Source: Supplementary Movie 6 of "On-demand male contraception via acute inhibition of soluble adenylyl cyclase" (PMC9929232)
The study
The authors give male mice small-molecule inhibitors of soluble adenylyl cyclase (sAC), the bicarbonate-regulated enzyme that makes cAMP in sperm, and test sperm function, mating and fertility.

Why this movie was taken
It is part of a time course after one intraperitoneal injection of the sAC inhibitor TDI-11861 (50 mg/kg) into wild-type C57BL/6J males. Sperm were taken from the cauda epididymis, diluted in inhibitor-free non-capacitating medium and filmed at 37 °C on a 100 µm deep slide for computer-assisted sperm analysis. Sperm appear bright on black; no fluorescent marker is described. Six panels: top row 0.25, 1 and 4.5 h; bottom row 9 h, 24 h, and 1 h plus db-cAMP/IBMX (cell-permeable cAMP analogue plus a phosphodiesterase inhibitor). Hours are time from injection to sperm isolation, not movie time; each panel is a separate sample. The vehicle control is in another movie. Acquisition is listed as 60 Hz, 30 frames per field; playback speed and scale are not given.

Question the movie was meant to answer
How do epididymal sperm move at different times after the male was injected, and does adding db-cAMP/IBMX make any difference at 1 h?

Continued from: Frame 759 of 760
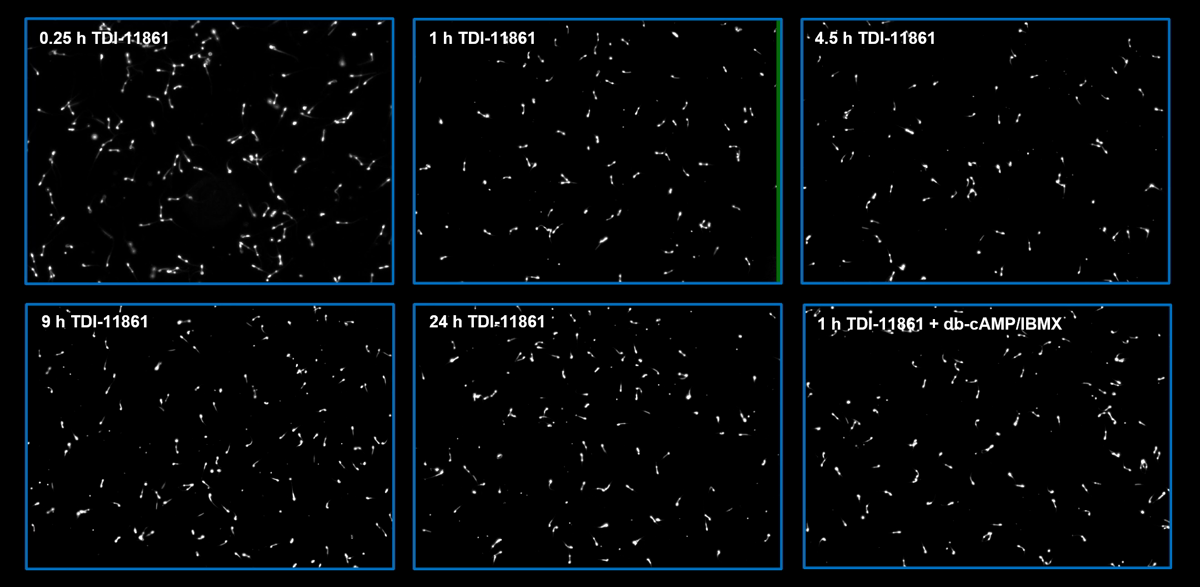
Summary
Mouse sperm swim when axonemal dynein bends the flagellum, and sAC normally supplies the cAMP that supports this, mainly through PKA. At 0.25 h the sperm are shown moving only in brief stretches (first frames 49–71); the rest is a held picture. In those stretches most stay put and a minority twitch in place, with very little travel. At 1 h most sperm are still, but a few turn or creep and one held tail in a branched group flexes on every pass (frames 247–261). At 4.5 h a minority moved, some swinging without travel (frames 281–291). At 9 h about a third of cell traces travelled. At 24 h about half did, and cells that overlapped swam apart (frames 113–143), although some neighbours never moved. With db-cAMP/IBMX, about two in five traces travelled, many swinging widely along short tracks.

The movie is one short swim repeated. The 1, 4.5, 9 and 24 h samples restart every 46 frames, the db-cAMP/IBMX sample about every 23, within blocks of 152 frames. It gives no evidence about endurance. Drug retention by sAC and its later release are inferred.

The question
The movie answers this clearly for direction, and roughly for degree. Progression is almost absent at 0.25 h (frames 49–71) and 1 h (2 of 63 traces, frames 49–93). It is slight at 4.5 h (3 of 55), partial at 9 h (31 of 95) and widespread at 24 h (42 of 90). So 9 h ranks above 4.5 h in these fields. In the study's separate vehicle movie 52 of 100 traces travelled, so 24 h looks close to normal.

Adding db-cAMP/IBMX makes a visible difference: 31 of 80 traces travelled while the 1 h counterparts stayed nearly still (frames 71–93). The block therefore lies upstream of a usable motor, though net travel per frame of moving cells is about half that at 24 h. One short field per sample, unknown scale and possibly different playback rates prevent true speeds or population percentages. Frames 155–180 are unreliable because of video faults, which recur at each later block start.

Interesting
First, supplied cAMP restores beating more obviously than progression: the heads swing widely while the cell advances little. Adhesion, an altered waveform, incomplete rescue or a missing sAC-dependent input could each explain this. In sAC-null sperm, db-cAMP restores motility less well than 8Br-cAMP (PMC11855772), so a limited cAMP supply is one candidate. I am fairly confident of the pattern, but not of the cause. High-speed flagellar imaging with both analogues, over a dose range and on non-stick surfaces, would separate these.

Second, moving and still sperm lie side by side at 4.5 and 9 h. Individual cells may cross a cAMP threshold at different times as the drug leaves, or some may simply be damaged; the vehicle movie also contains many still cells. I am confident of the mixture and unsure of its origin. Adding db-cAMP/IBMX during filming, with a viability dye, would show which still cells can be rescued.

Third, inhibited sperm are not completely silent: a minority twitch at 0.25 h, and one 1 h tail flexes several times within a single pass. Residual cAMP or cAMP-independent dynein activity could cause this; repeated alternation makes passive relaxation unlikely. sAC-null sperm also twitch in place (PMC11855772), so sAC may be needed for progression more than for any bending at all. I am confident of the twitching and unsure of its source. Longer high-magnification filming with PKA inhibition or ATP depletion would test it.

In the study's movie of the related inhibitor TDI-10229, sperm at 1 h swim about as much as vehicle sperm. Its residence time on sAC is about 8 s at 37 °C, against about 390 s for TDI-11861 (PMC9554468). This fits slow dissociation as the reason the block survives dilution, though the two drugs may also differ in exposure.

